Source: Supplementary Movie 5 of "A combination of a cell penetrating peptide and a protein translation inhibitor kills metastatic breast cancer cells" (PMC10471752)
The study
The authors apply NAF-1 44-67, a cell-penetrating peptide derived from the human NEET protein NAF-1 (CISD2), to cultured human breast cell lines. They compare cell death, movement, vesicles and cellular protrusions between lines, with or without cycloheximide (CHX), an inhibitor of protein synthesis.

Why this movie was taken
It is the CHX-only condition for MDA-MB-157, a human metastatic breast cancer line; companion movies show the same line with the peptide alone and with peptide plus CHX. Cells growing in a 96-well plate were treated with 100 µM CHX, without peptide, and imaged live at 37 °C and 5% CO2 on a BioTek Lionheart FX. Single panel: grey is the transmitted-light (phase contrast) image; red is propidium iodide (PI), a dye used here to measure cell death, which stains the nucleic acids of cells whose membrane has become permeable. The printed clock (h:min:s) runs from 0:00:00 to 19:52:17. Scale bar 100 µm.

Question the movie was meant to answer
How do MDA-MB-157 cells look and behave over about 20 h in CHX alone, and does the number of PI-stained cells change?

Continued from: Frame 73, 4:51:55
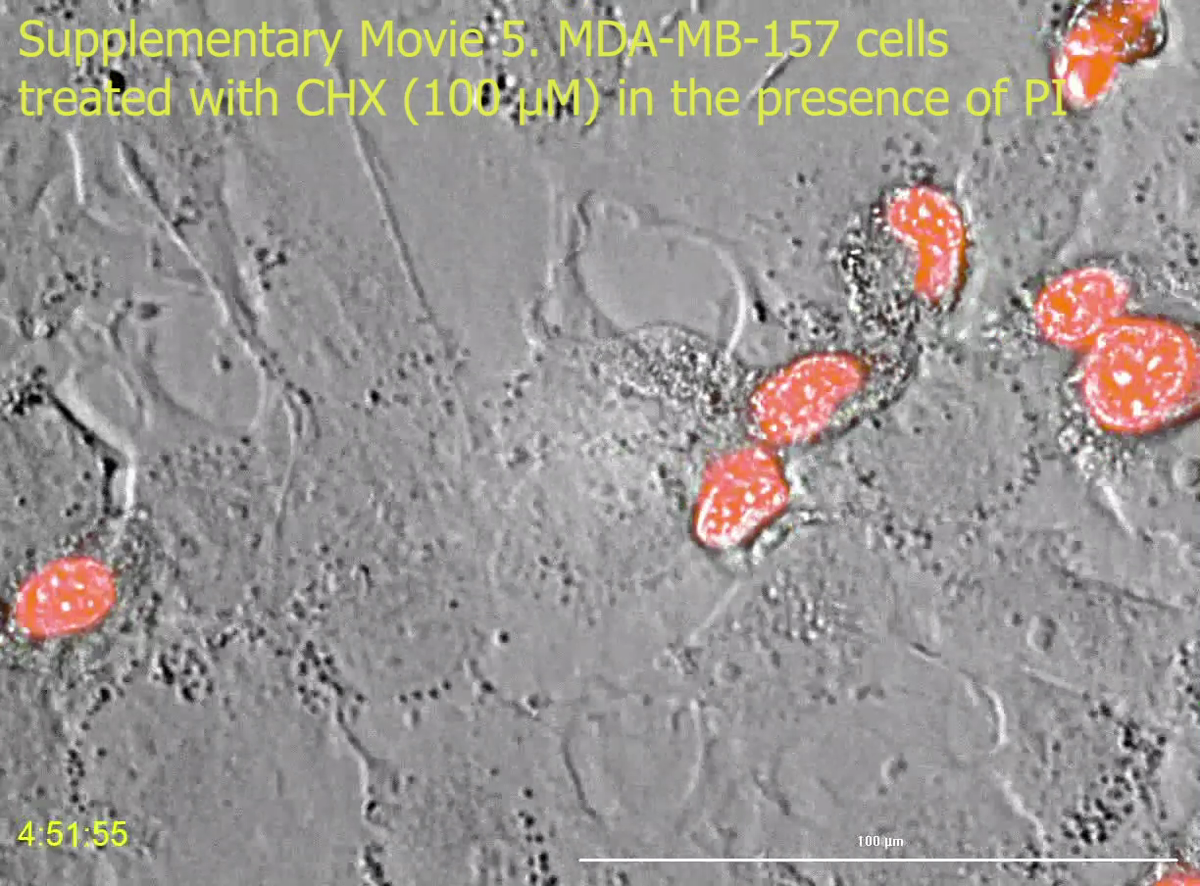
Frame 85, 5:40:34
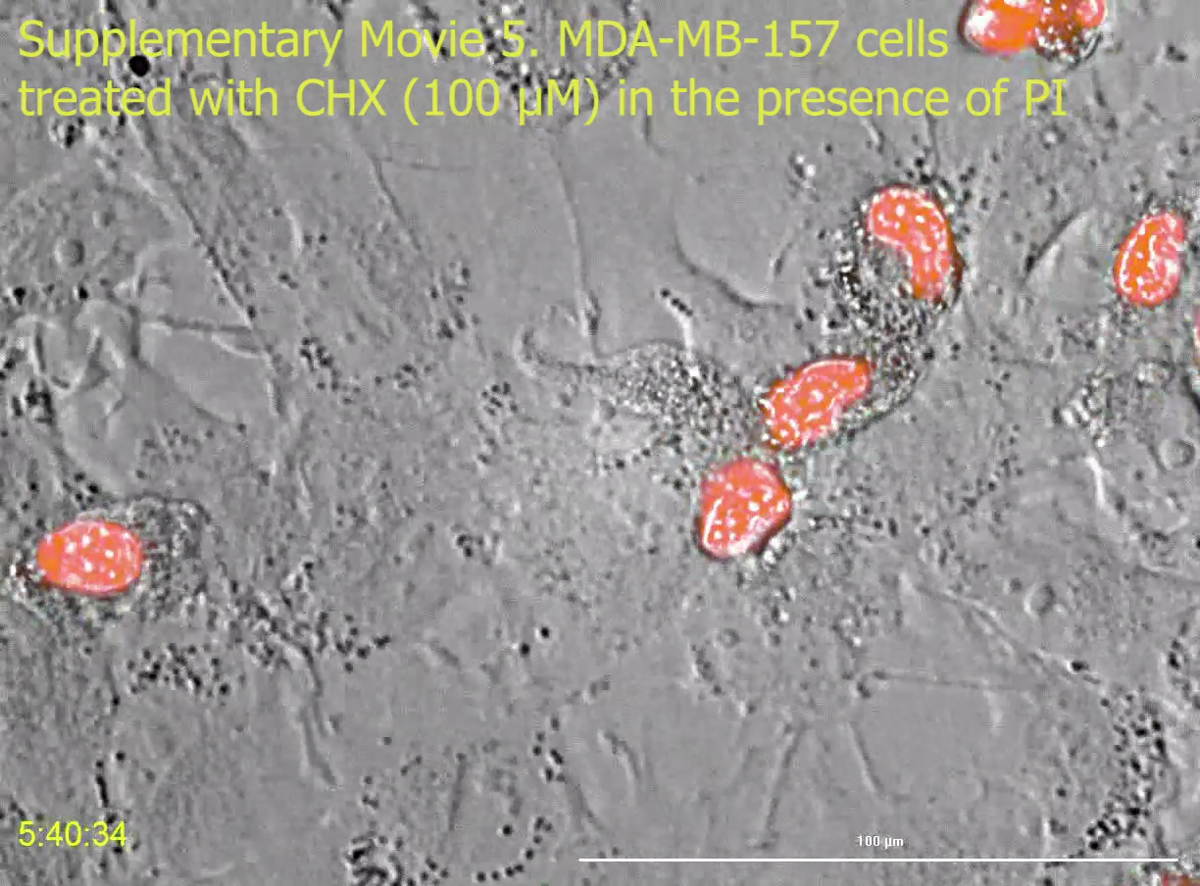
The living MDA-MB-157 cells are still remodelling their margins and excluding PI at 5:40, so about five and a half hours in CHX have not visibly stopped motility or breached their membranes. The folds on the left weaken and re-form as a radiating cluster by 5:40, and straight, branching outlines appear in the lower centre. Both fit ruffles or retraction fibres left as edges withdraw, rather than progressive collapse.

The largest PI-positive body moves outward until only a sliver remains in view. As it goes, its smaller neighbour is drawn into a narrow spindle by about 5:16, loses contact between 5:21 and 5:31, then broadens again by 5:40. Stretch followed by recoil supports passive pulling on corpses, though rotation could contribute. A granular clump stays behind, probably cytoplasmic remnants still stuck to the layer. A straight strand beside the kidney-shaped corpse, distinct from 5:07 to 5:21, disappears at the same time, perhaps a tension-bearing edge that released.

No spread cell becomes PI-positive; the reduced PI area reflects the departing body, not recovery.

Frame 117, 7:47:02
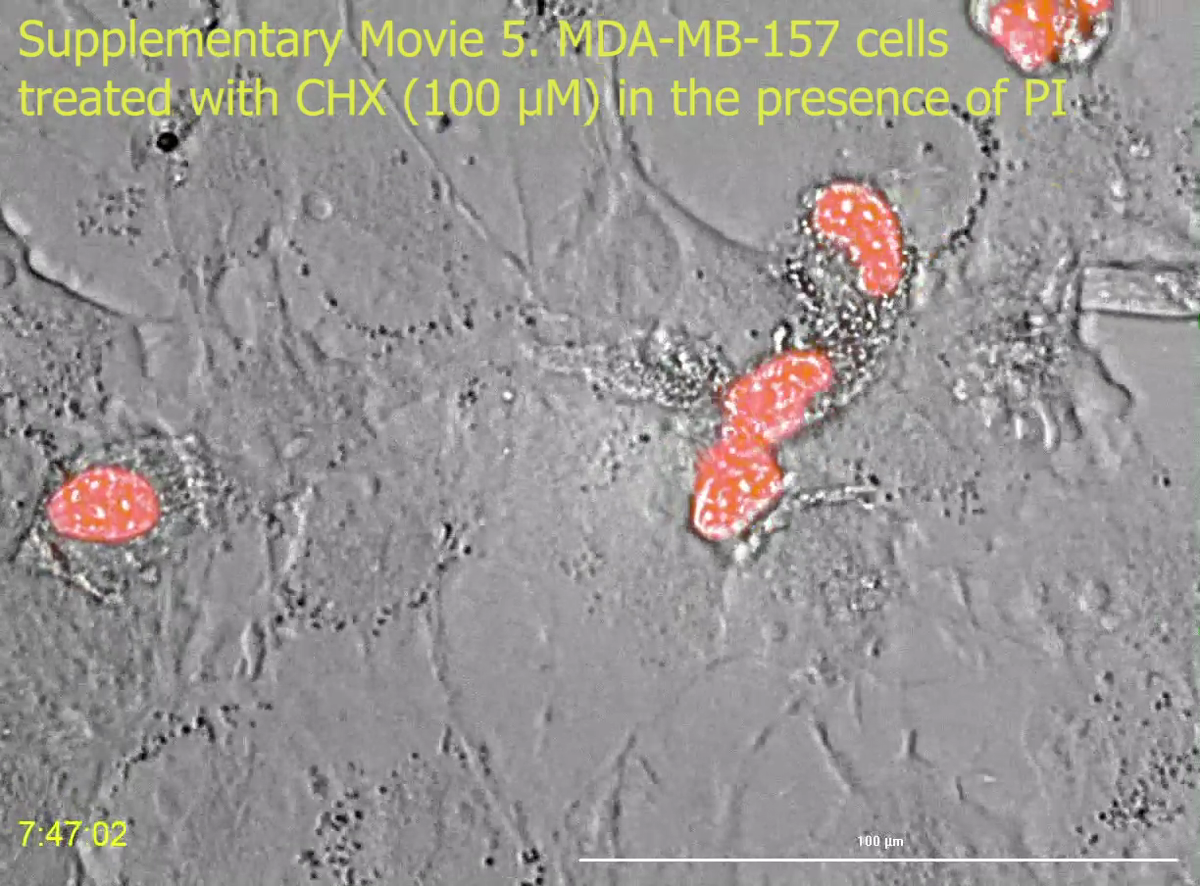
The living MDA-MB-157 cells still generate traction and refold their edges at 7:47, so proteins they already have evidently support motility more than seven hours into CHX. On the left, the radiating folds give way to a smooth triangular area about 40 µm across by 6:43, which narrows by 7:27 and is replaced by a curved margin by 7:47. That reversibility fits retraction followed by re-spreading rather than progressive detachment.

At the right edge, a straight-sided band about 8 µm wide is distinct by 7:27. By 7:47 it ends at a scalloped margin beside finger-like folds, probably a taut process and ruffles of a withdrawing cell; the smooth area below may be bare substrate or thin lamella.

The kidney-shaped corpse drifts outward until about 6:24, stays there until about 7:00, then reverses, covering about 9 µm in the last 20 minutes as the two central bodies close up and touch. Changing pull from live neighbours could explain this. PI-positive bodies in view fall from eight to five because three leave the field; no spread cell becomes PI-positive.

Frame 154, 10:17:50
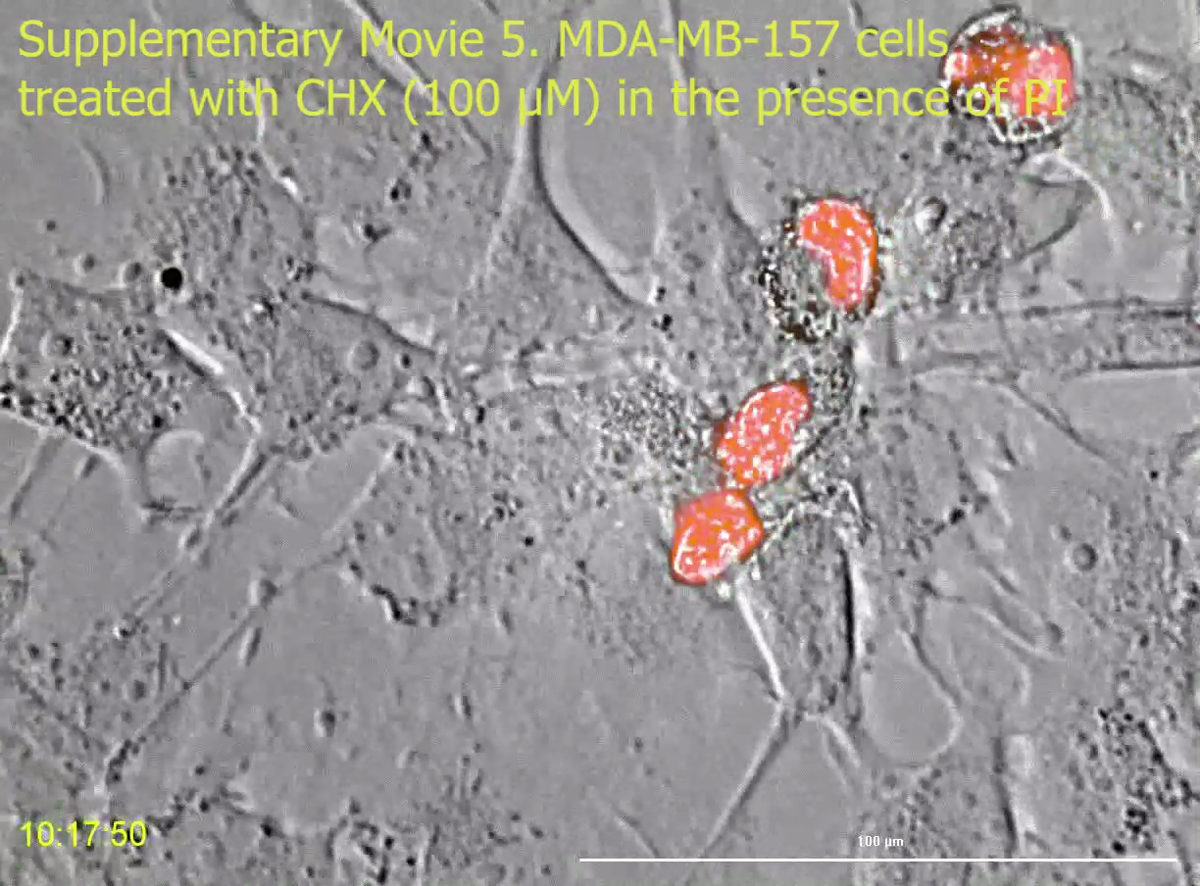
Retraction now outweighs re-spreading in parts of the MDA-MB-157 layer, although the living cells still exclude PI after ten hours in CHX. On the left, a granular cell comes into view from about 8:00, already compact, and its neighbours withdraw around it: smooth lens-shaped areas open and close between them, and by 10:17 thick edges and long tapering processes remain. Below the central corpses, arched margins gather into a stalk by 9:00; by 10:17 a narrow cell stands there with a forked process. Straight bands from the right edge reach the central group from about 9:00, probably cell processes under tension.

Contraction of existing actomyosin against a few remaining adhesions would fit. Loss of short-lived adhesion or spreading proteins could contribute, but so could ordinary migration: untreated cells of this line also compact and taper into processes by about ten hours in a companion movie. My earlier view that the edges were simply cycling is therefore less secure.

The kidney-shaped corpse's granular bridge to the central bodies thins, while the upper corpse turns and moves fully into view. The left corpse is carried out, and another stained body only briefly enters at the right edge. Four remain, without visible new PI uptake.

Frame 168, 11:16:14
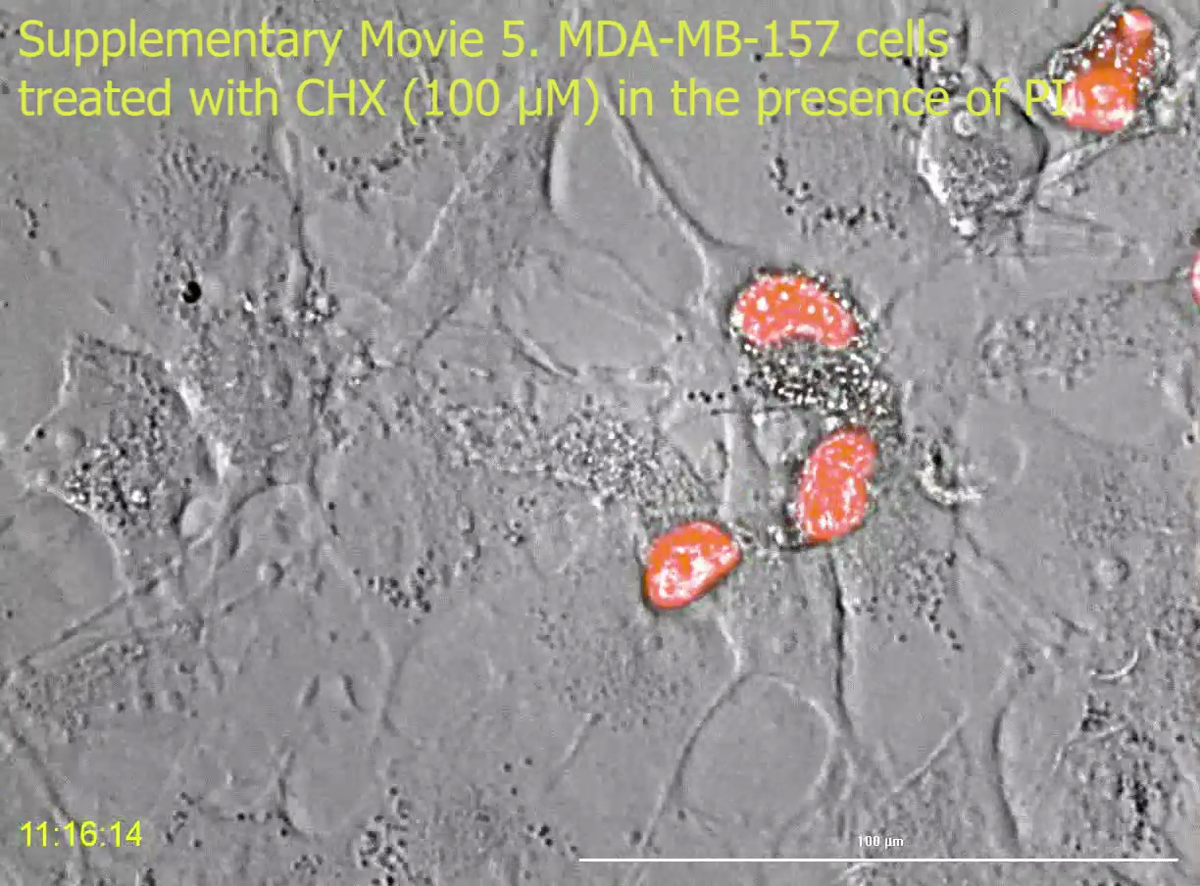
Living MDA-MB-157 cells continue to generate traction and exclude PI after eleven hours in CHX, but retraction is local rather than spreading through the whole layer. Below the upper corpse, a granular cell gathers into a compact body about 20 µm across, with sharp edges and short taut strands, mostly after 11:06. Nearby, the straight bands from the right broaden into a flat granular sheet from about 10:47, probably a cell re-spreading. The forked process below the central corpses opens into a rounded loop by 11:16. This mixture tempers my suggestion that retraction was taking over.

The kidney-shaped corpse turns by nearly a right angle, carrying its granular cytoplasm with it, while a taut strand meets its shoulder. The two central bodies separate between 10:37 and 10:47, the upper one still joined to it by the granular bridge. Unequal pull from live neighbours on anchored corpses fits best.

Stained bodies appear only at the field's edge, already PI-positive, so no new death is shown.

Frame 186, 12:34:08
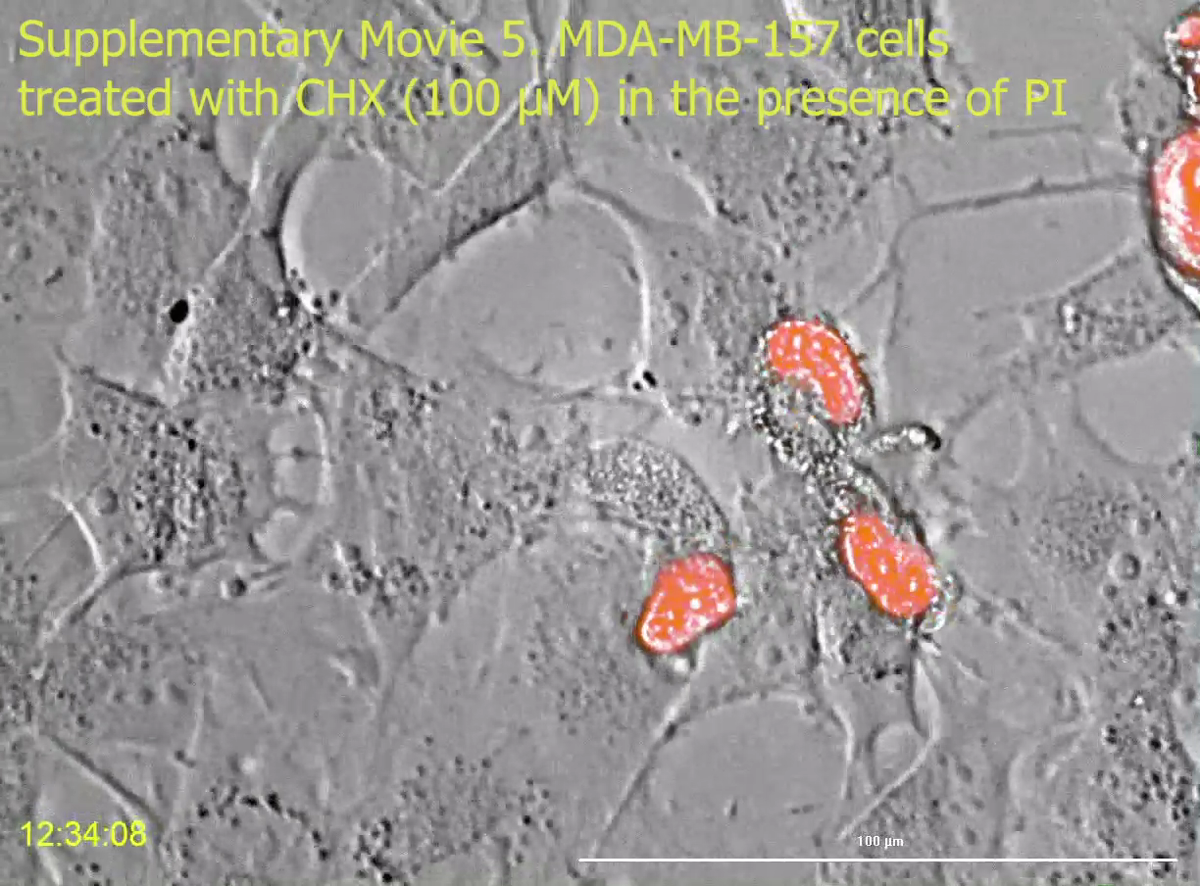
Living MDA-MB-157 cells are pulling on a sparser set of contacts by 12:34. Several margins become smooth concave arcs between narrow strands, framing clear areas above the central corpses, to their right and below them; the area above is nearly 40 µm across. Such arcs suggest contractile actin edges pinned at remaining adhesions, with bare substrate between, though very thin lamellae remain possible. Retraction therefore looks less local than I judged at 11:16, although the compact cell below the upper corpse loses its sharp, rounded outline again by about 11:35. Untreated cells of this line also pull back and leave clear space by about 12:24 in a companion movie, so this need not be a CHX effect.

The kidney-shaped corpse's granular bridge is drawn into a side strand by 11:40 and lies as a taut cord by 12:34. The upper central body, still attached, is carried about 16 µm over the interval, and swings round by about 50° after 12:05, while a curled process appears beside the cord, perhaps a recoiled tether. This supports passive traction.

The upper corpse moves to the edge as an already stained body enters from the right. The spread cells still exclude PI, with no new death visible.

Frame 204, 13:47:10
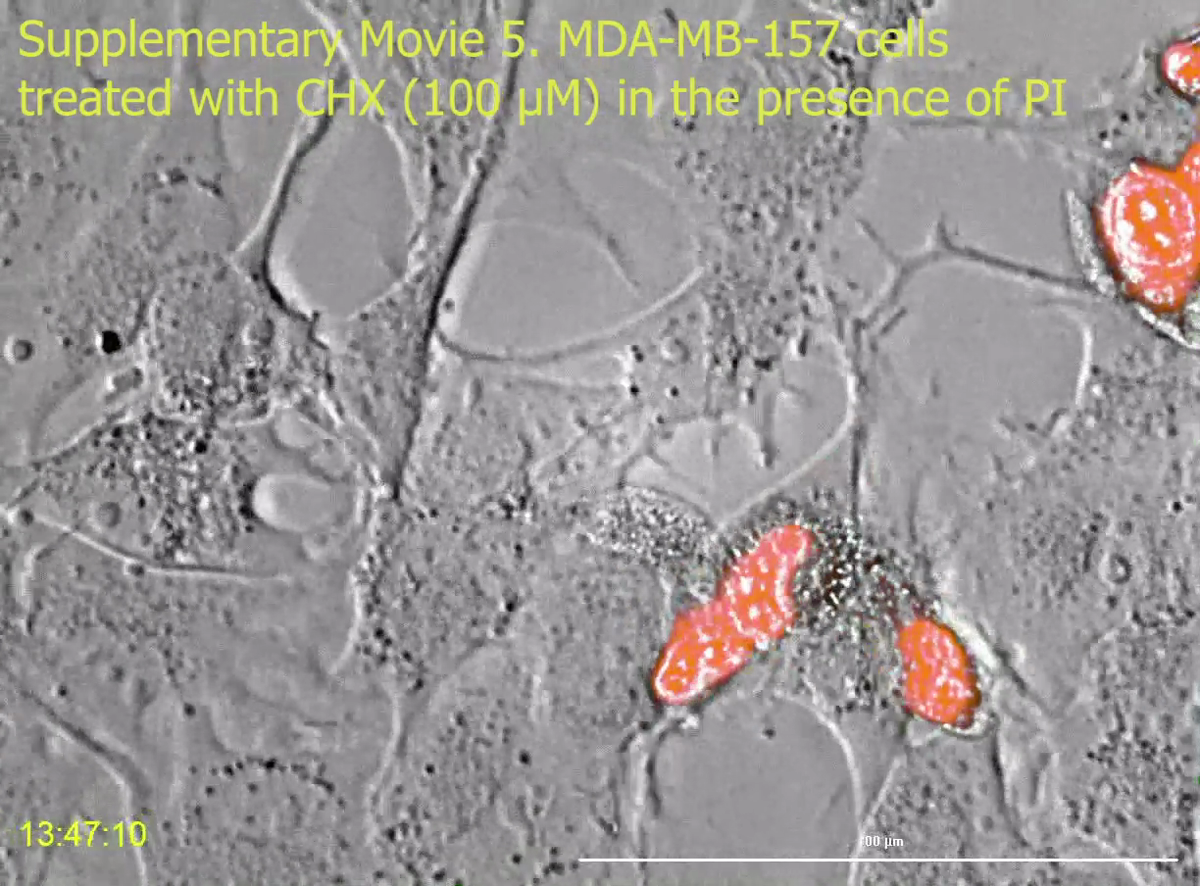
Living MDA-MB-157 cells still generate strong traction nearly fourteen hours into CHX, and they continue to exclude PI. Above the central corpses, a cell margin pulls into a taut, straight edge beside clear areas, mostly from 12:58 onward. Another clear area opens where the kidney-shaped corpse had been approaching, its curved rim bearing short spurs by 13:47. Such spurs could be retraction remnants or small protrusions.

The kidney-shaped corpse turns slowly at first, then travels about 35 µm, mostly after 13:22, meeting the lower-left corpse by 13:47; its granular cytoplasm stays tied to the lower-right one. A vertical strand lies along the vacated path. This burst fits a live neighbour's pull or recoil of the tether, not death. The curled process lies free by 12:58, then is lost from view.

The lower-right corpse's PI stain tapers faintly into the cord from 12:43, perhaps nucleic acid drawn out under tension. Other stained bodies only shift at the field's edges, so no new death is visible.

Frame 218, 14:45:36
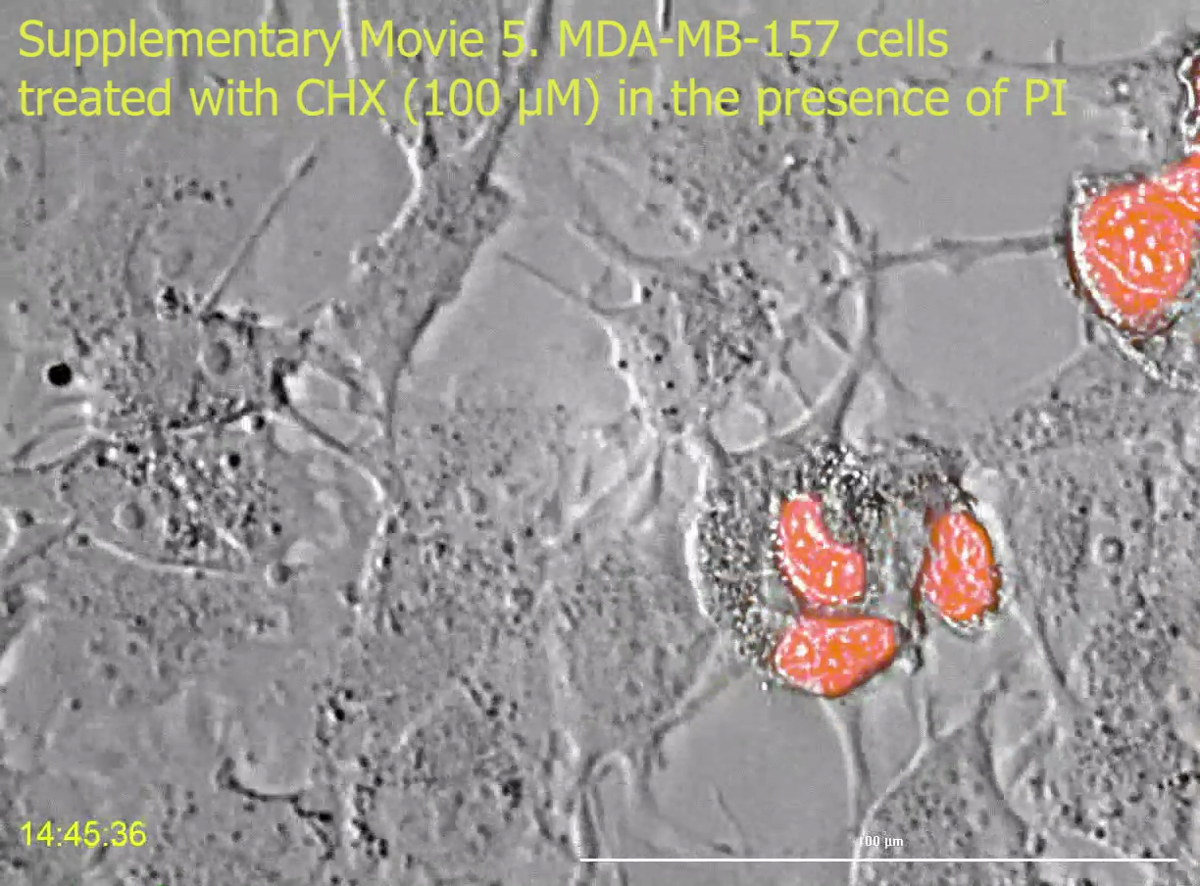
Living MDA-MB-157 cells keep pulling on their neighbours and excluding PI at 14:45, while three stained bodies are gathered into one granular mass about 50 µm wide. The kidney-shaped and lower-left bodies overlap at 14:06, separate by 14:21 as the lower one swings round, and lie nearly at right angles by 14:35. Granular material gathers beside them into a sharp-edged border, and faint PI streaks on that side fade. The lower-right body is drawn about 18 µm inward.

This grouping makes my treatment of them as separate corpses less secure: they could be nuclei sharing one dead cytoplasm, corpses clumped by their tethers, or remains being gathered by a live cell. Phase contrast cannot distinguish these.

The strand above thickens into a Y-shaped connection to the mass, probably a live process under tension. On the left, a granular cell compacts and a thin straight fibre about 30 µm long appears beside it, consistent with retraction. The dead bodies at the right edge only shift; no new PI uptake is visible.

